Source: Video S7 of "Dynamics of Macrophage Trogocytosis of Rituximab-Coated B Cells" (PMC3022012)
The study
The authors use live microscopy and flow cytometry to study how RAW264.7 cells (a mouse macrophage line) interact with Ramos cells (a human B lymphoma line) coated with rituximab, an antibody against the B cell surface protein CD20. Trogocytosis means one cell removing surface molecules from another.

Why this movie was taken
It is a late view of the mixed culture, with no inhibitor mentioned. RAW cells were grown overnight on cover glass, and Ramos cells (about 12 µm across) were laid over them. Green is Alexa Fluor 488 on the rituximab, which was put on the Ramos cells before mixing; it marks the antibody wherever it is and does not by itself identify a cell type. The grey image is transmitted light. Single panel, live at 37°C, starting about 1 h after the Ramos cells were added; one image every 30 s for about 5 min. Red scale bar 10 µm. The caption does not say whether this is widefield or confocal.

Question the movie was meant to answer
About an hour after mixing, where is the labelled rituximab in the culture, in what form, and does its distribution change over a few minutes?

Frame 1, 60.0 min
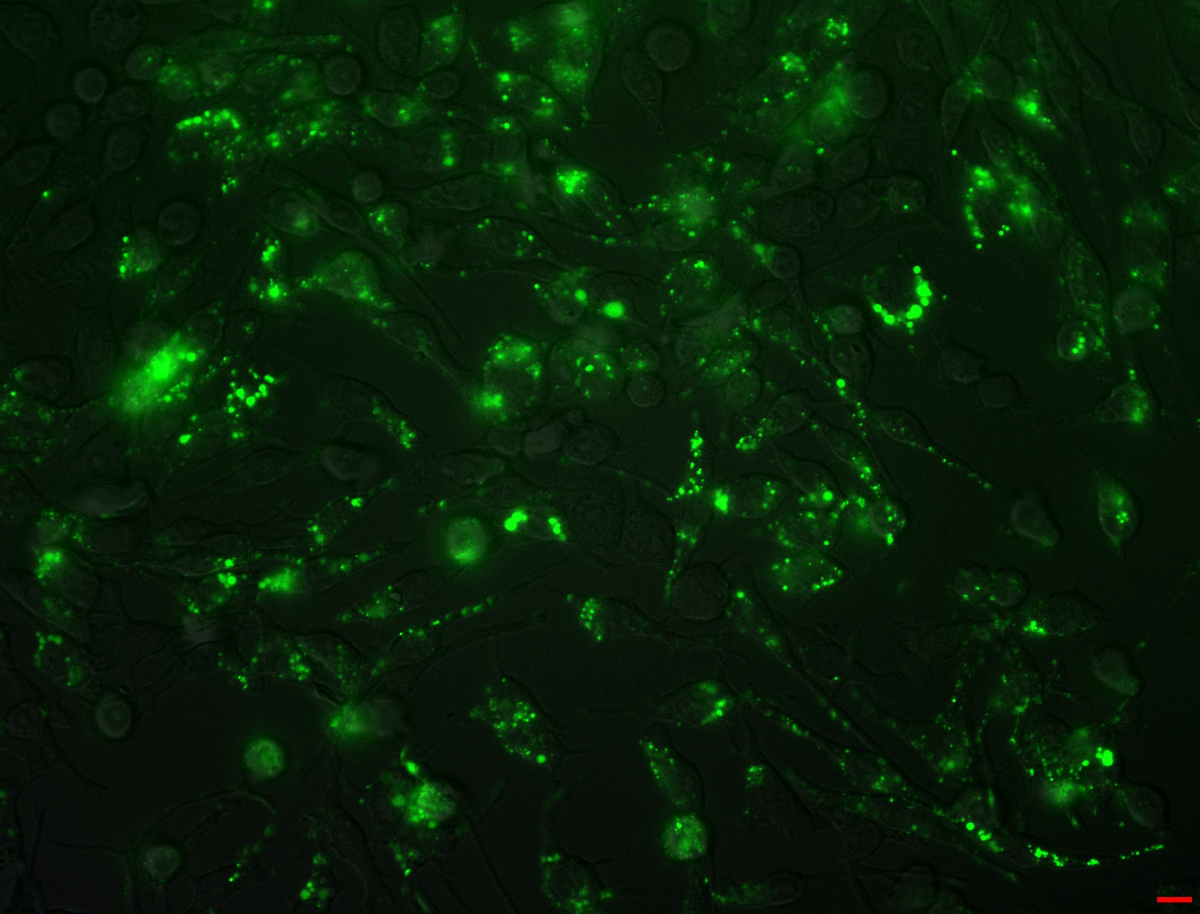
Two cell types meet here over an antibody. RAW macrophages are the spread, elongated cells attached to the glass; Ramos B cells are probably most of the smooth round ones about 12 µm across. Rituximab binds CD20 on the B cell and leaves its Fc tail exposed for the macrophage's Fcγ receptors. In other work on this kind of pairing, receptor engagement gathers the antibody at the contact, and the macrophage pulls off antibody, CD20 and some membrane, often leaving the B cell intact. Because only the Ramos cells were coated, label in a macrophage must have come from them, by trogocytosis, by whole-cell phagocytosis or as shed antibody.

An hour in, transfer looks well advanced. Most rituximab sits as discrete puncta and larger clumps in or on the adherent cells, clustered over cell bodies and strung along thin processes. A few round cells still carry diffuse or mottled label, while many others are nearly dark, as expected if they have been stripped, though a single frame cannot show that they once were bright. The puncta are probably endocytic vesicles, but surface patches remain possible, and out-of-focus haze hides some contacts. The next five minutes will test whether this distribution is still changing.

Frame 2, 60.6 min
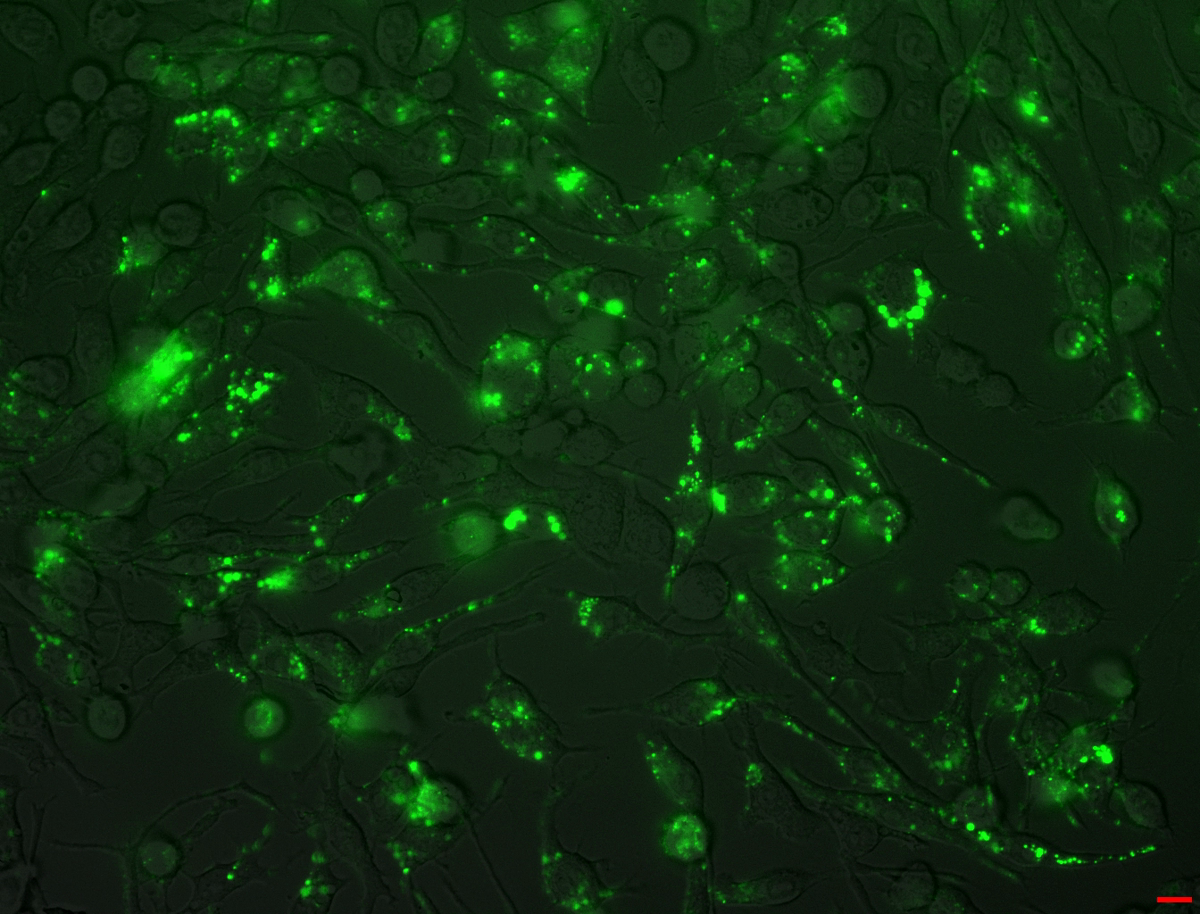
The macrophages keep almost all their rituximab over this half minute, and no new transfer from a B cell can be made out. The large clumps stay in the same adherent cells, while smaller puncta shift by a micrometre or so within cell bodies. Label in thin processes looks more mobile: the bead pattern changes markedly, and one tight group seems to shift about 4 µm toward the cell body. That is compatible with endosomes moving on the cytoskeleton, though one 30 s step cannot pair beads with certainty or separate directed transport from random motion. Cell outlines and some nuclei are now clearer, and many puncta lie beside the nucleus, which favours vesicles but does not exclude patches on the surface above.

The clearest movement is by a round, still-labelled cell, probably a Ramos cell, near the lower edge of the culture. It shifts about 12 µm, its own diameter, and keeps its mottled label. That is fast for B cell crawling, so it is probably loosely held and drifting. A faint smudge remains where it sat, possibly shed antibody, but its origin is unclear.

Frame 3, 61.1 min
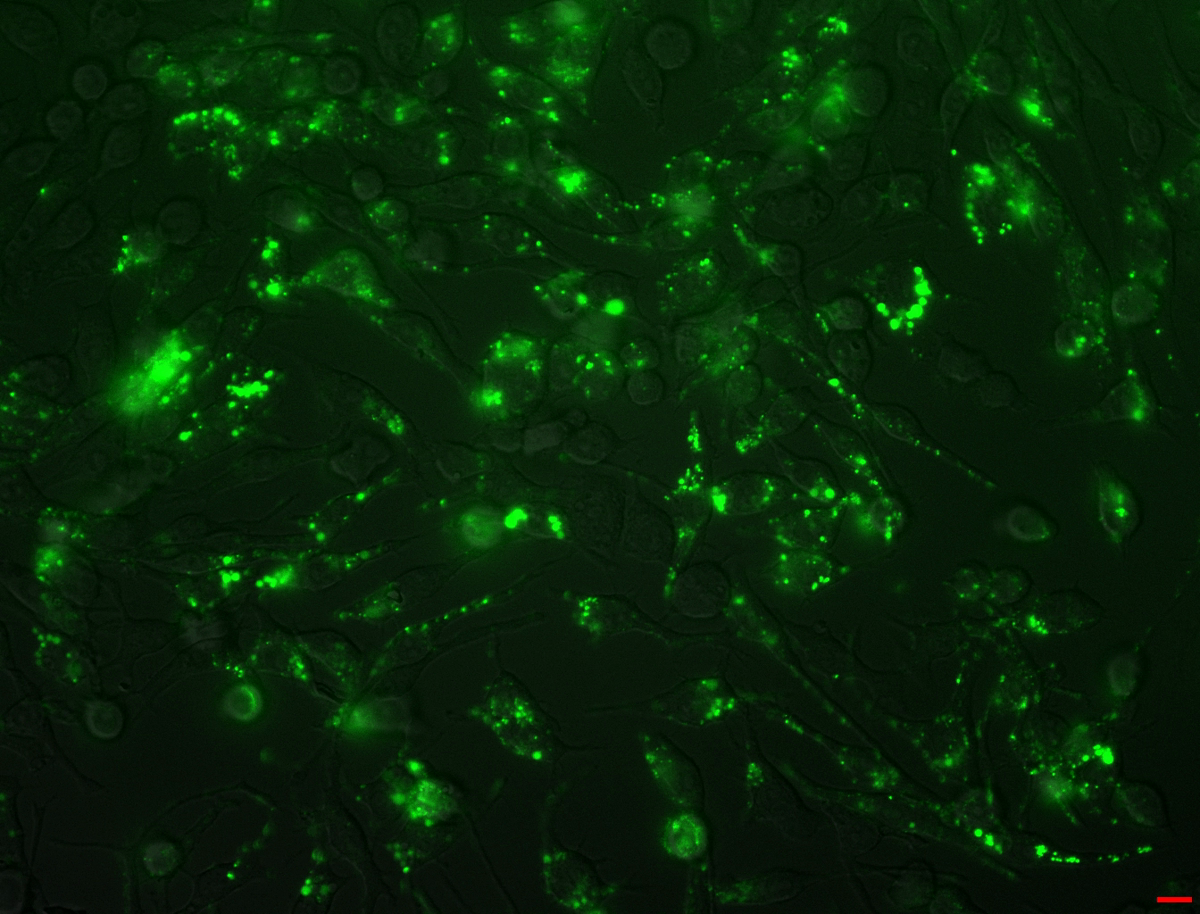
The macrophages still hold their rituximab as a lasting store of puncta and clumps, with no clear new transfer. Beads along thin processes stay confined there, but their pattern changes too much in 30 s to say whether they keep their order. One group of puncta in a macrophage on the left looks more compact, perhaps from vesicles clustering or docking, but a small focus change could also merge them.

The loose labelled cell, probably a Ramos cell, moves roughly another 7 µm, bringing it close to the border of a puncta-bearing macrophage. Drift or a tug from an unseen process could both do this. Its label is now a crescent, several times brighter on one side than the other. Dark round neighbours show only faint rims, so optics alone do not explain it; rituximab–CD20 capping or a rotated cell fits better. The smudge stays put as the cell leaves, so it is probably antibody-bearing material left on the substrate.

Another, nearly unlabelled round cell beyond the tip of a thin process shows a small cluster of rituximab at its tapered end. That looks like a B cell gathering antibody at a uropod, its rear pole.

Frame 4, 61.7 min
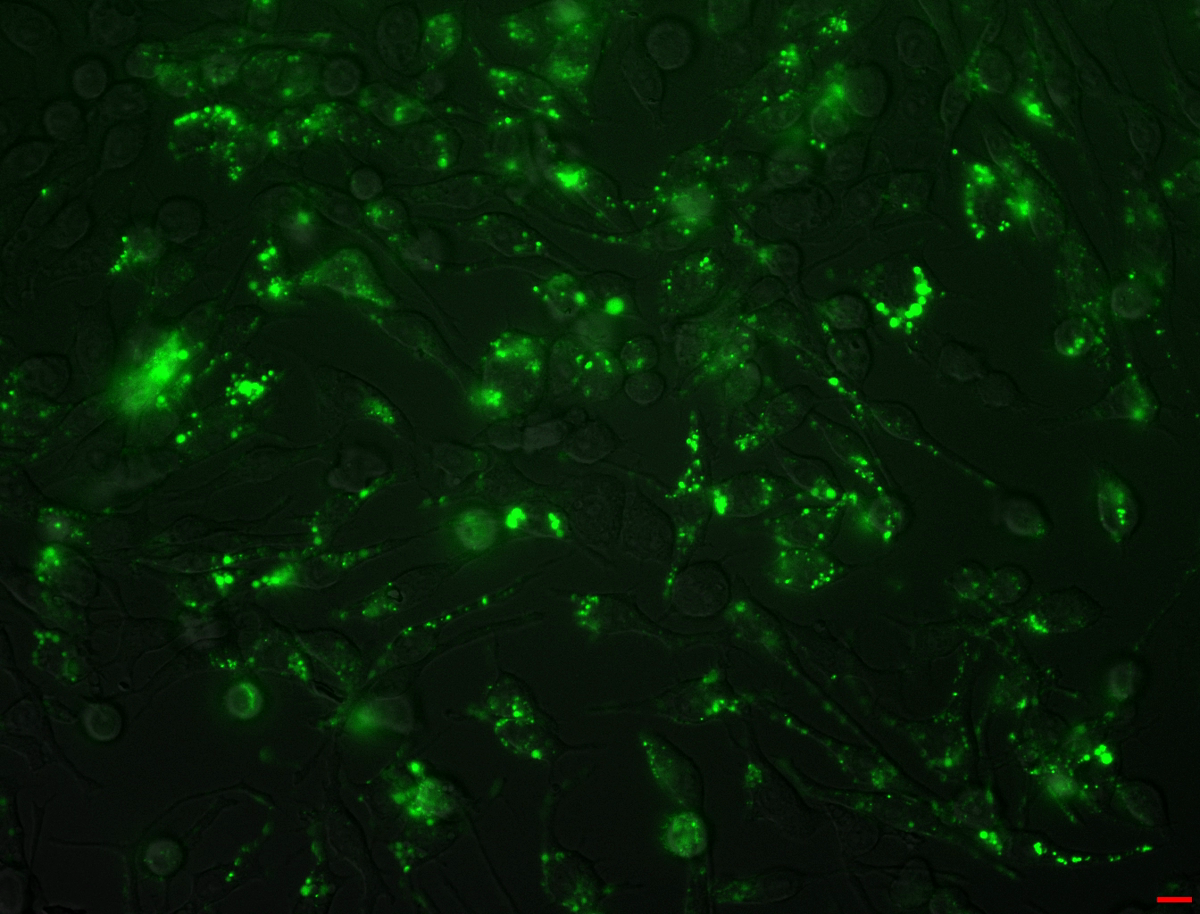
The macrophages keep rearranging the rituximab they hold rather than visibly acquiring more. In the macrophage on the left whose puncta had begun to gather, a ragged row is now a rounder central clump ringed by small separate puncta. Neighbouring puncta stay about as sharp, so focus alone is a weaker explanation than before. Endosomes moving inward and docking or fusing would do this, but at 30 s spacing fusion cannot be told from crowding.

The loose labelled cell, probably a Ramos cell, has almost stopped beside the macrophage and keeps its uneven rim. A tether could hold it, though drift may simply have ended. Another diffusely labelled round cell shifts about 2 µm away from two bright clumps, which stay where they are. Those clumps therefore probably belong to the adherent neighbour, and no label is seen passing between them. Nearby, an unlabelled cell changes from an angular to a lobed outline, probably by membrane ruffling, without gaining antibody.

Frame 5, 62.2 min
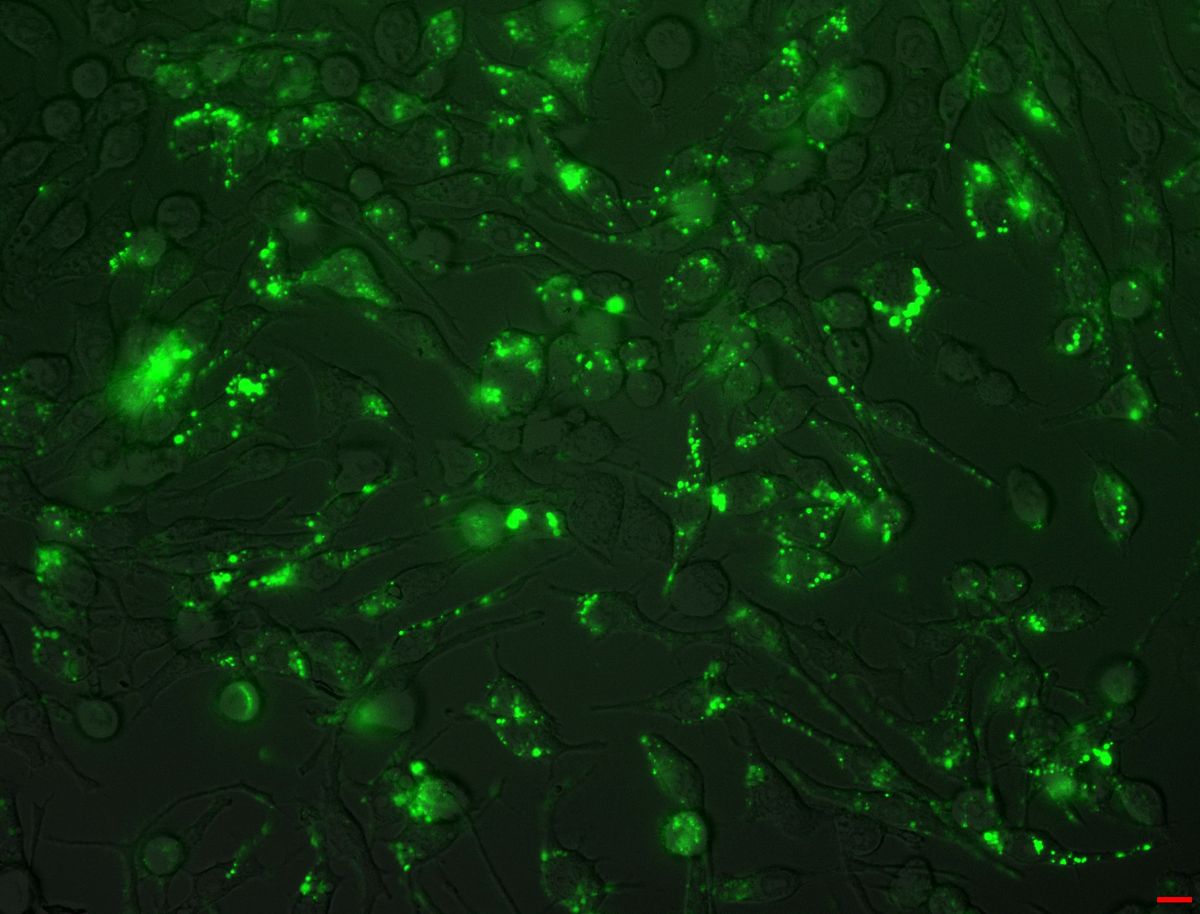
The macrophages spend this half minute holding rituximab they already have, and no new transfer can be made out. In the left-hand macrophage the central clump keeps its place with small puncta around it. That persistence supports real clustering, probably of endosomes, but the signal is too bright to tell docked vesicles from fused ones.

The clearest change is in the nearly unlabelled cell beyond the tip of a thin process, probably a Ramos cell. It elongates and its body swings about 5 µm toward that tip, while the compact patch of rituximab at its far pole moves only 1–2 µm and looks brighter. A polarised B cell extending its front and leaving antibody-bound CD20 in its rear uropod would look like this, so the cell is not fully stripped.

The loose labelled cell, probably also a Ramos cell, stays beside its macrophage, and its label is now a clearer crescent on one side, as capped rituximab–CD20 would be. The diffusely labelled round cell is back nearer the two bright clumps, so its earlier shift was probably rocking. Several dark round cells look paler, but the transmitted background rose everywhere, so this is not antibody uptake.

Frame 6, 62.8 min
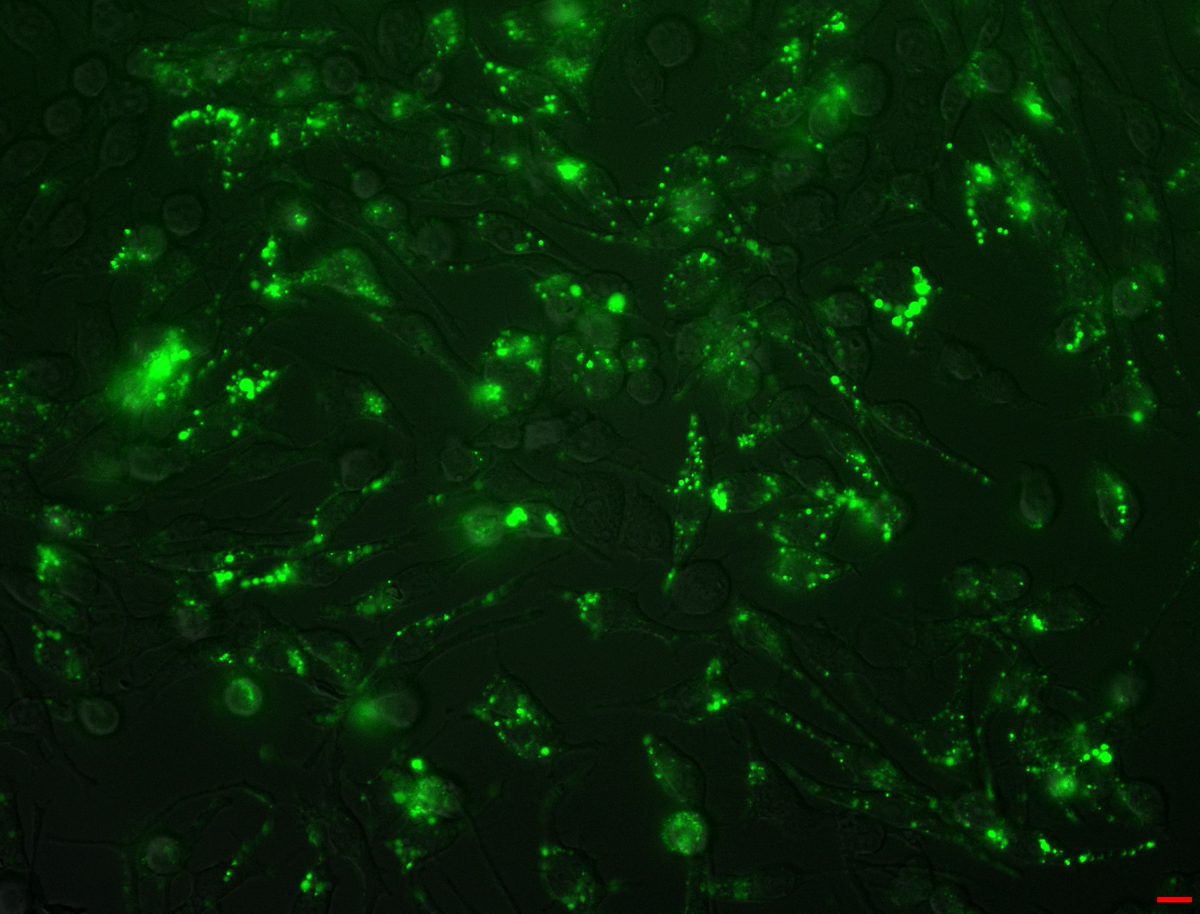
The macrophages now show a clear relocation of rituximab they already hold. In a crowded group, a large bright globule that had barely moved is displaced about 6 µm in 30 s, out of an adherent cell body into a narrow junction leading toward a round, puncta-bearing cell. Its smaller neighbour shifts about 1 µm the same way, so a stream of the cell's contents or a pulled vesicle fits better than jitter. In another macrophage a heap of label is strung out into a row of globules, and beads in thin processes also shift by several micrometres. The left-hand macrophage keeps a rounded central body about 4 µm wide with small puncta around it; tight packing and fusion remain equally possible.

No B cell visibly gives up label. The loose labelled cell, probably a Ramos cell, keeps a strong crescent and edges about 1 µm closer to its macrophage, so a stable cap stays likely. The elongated cell beyond the process tip keeps its polar patch of rituximab in place, again as a uropod would. The paler look of the dark round cells has reversed as the transmitted light dimmed, confirming it was not uptake.

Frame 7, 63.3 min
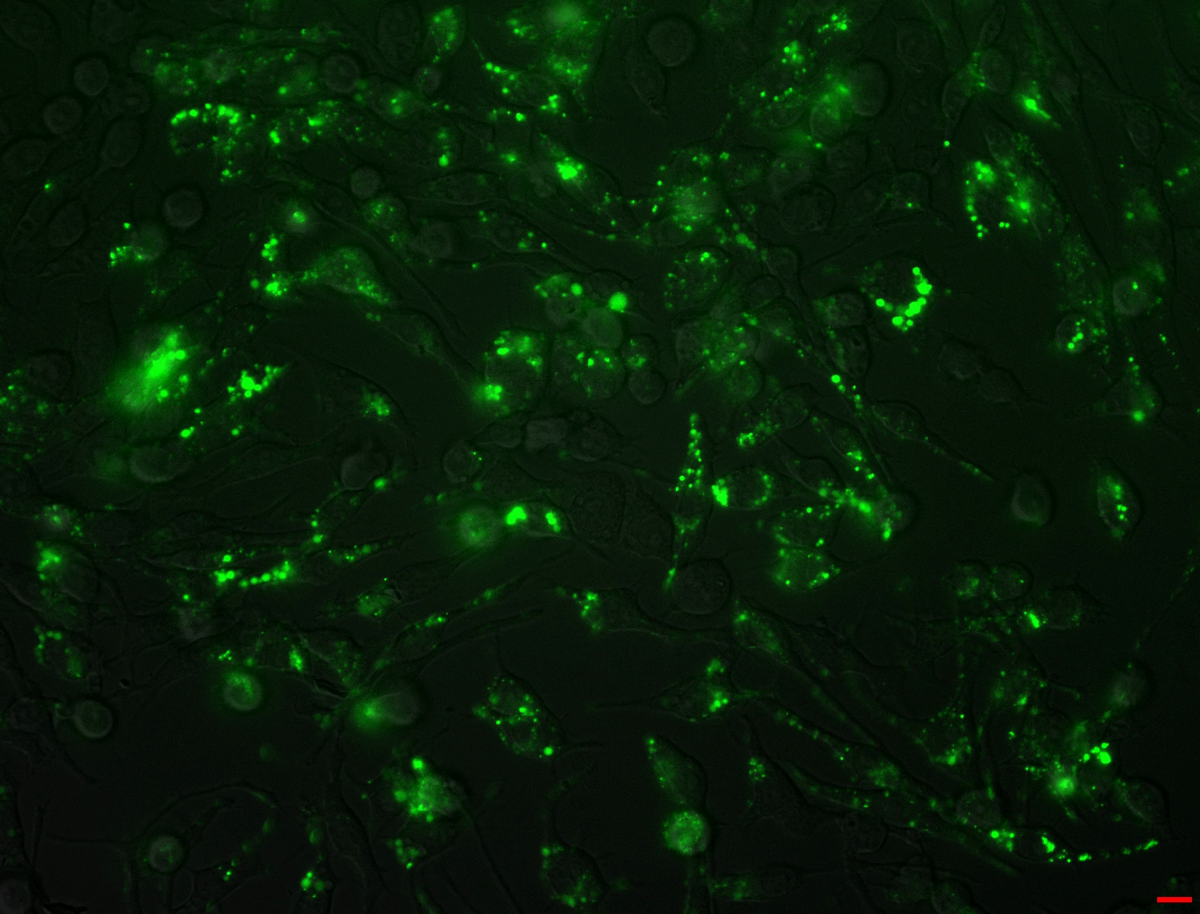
The macrophages continue to move rituximab they already hold, and no B cell visibly hands over more. In the crowded group, the large globule advances another 3–4 µm through the junction toward the round, puncta-bearing cell, and its smaller neighbour follows by about 1 µm. Two successive steps in one direction make transport or streaming likelier than random motion. In the left-hand macrophage, the bright central body persists, while the small puncta crowd against it and line up toward the cell's tapered end. Endosomes docking around a larger compartment would fit, but fusion inside that body cannot be excluded.

The loose labelled cell, probably a Ramos cell, moves 1–2 µm closer to its macrophage. Its label is still one-sided, but dimmer and beginning to shift toward the macrophage side; the whole image is dimmer too, so no loss of antibody is implied. The cell beyond the process tip loses its visible polar patch as it shortens. The uropod may have retracted or turned out of focus, or the patch may have been shed. The diffusely labelled round cell shifts away from its neighbouring clumps by about 2 µm while they stay put, suggesting weak attachment.

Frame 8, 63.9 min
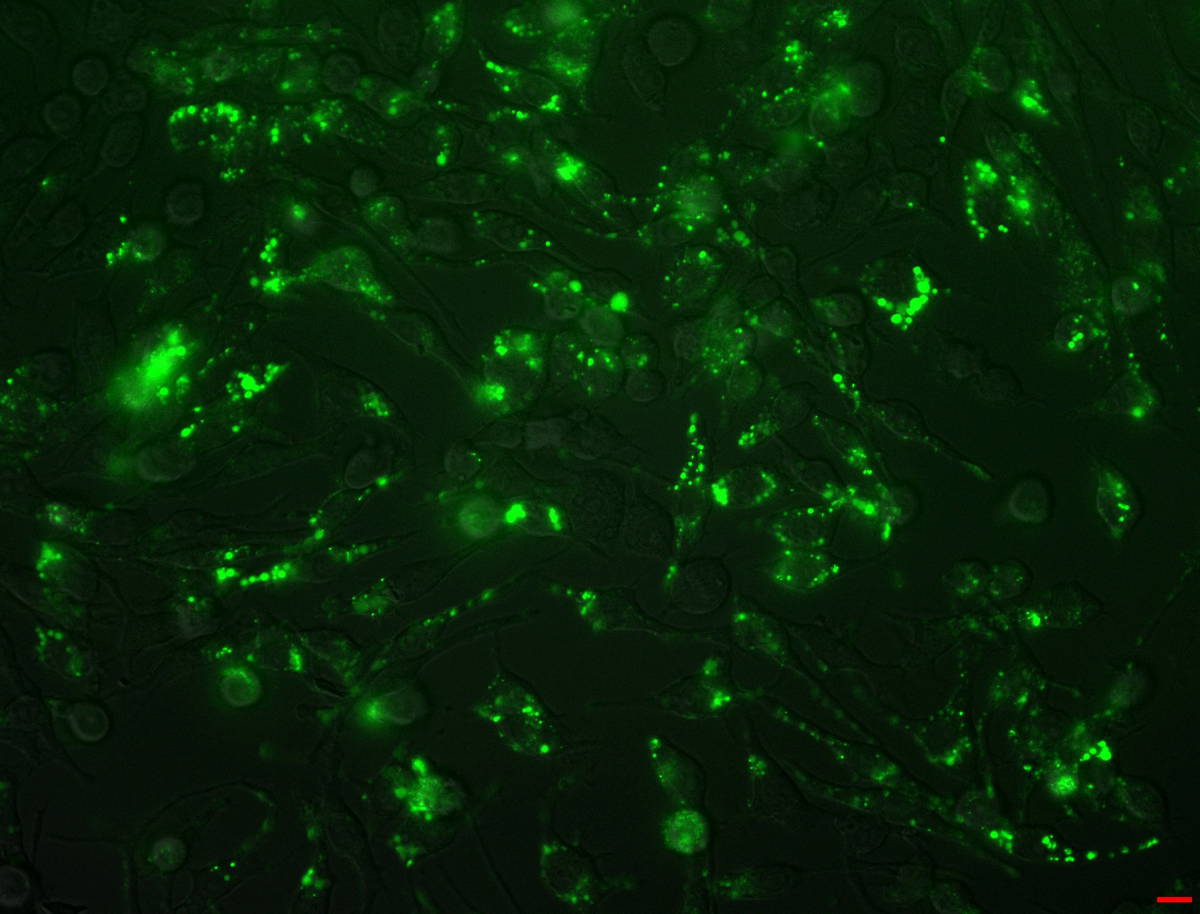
The macrophages are still relocating rituximab, with no visible handover from a B cell. In the crowded group, the large globule slows to about 1.5 µm as it arrives beside the round, puncta-bearing cell, while its smaller neighbour speeds up to about 2 µm in the same direction. The two move along a shared route but not as one rigid unit, as expected of separate vesicles carried through one process. In the left-hand macrophage the central body is unchanged, and the puncta toward the tapered end form a denser, brighter row. More faint puncta are visible across the field, but the whole image has brightened, so this is not uptake within 30 s.

The loose labelled cell, probably a Ramos cell, moves 1–2 µm closer to its macrophage, and the brightest part of its rim now faces that neighbour. Earlier the crescent lay to one side, so either the cell has rolled or antibody is gathering where Fcγ receptors can hold it. The diffusely labelled round cell shifts 2–3 µm sideways past its neighbouring clumps. The cell beyond the process tip has rounded up without a visible rituximab patch.

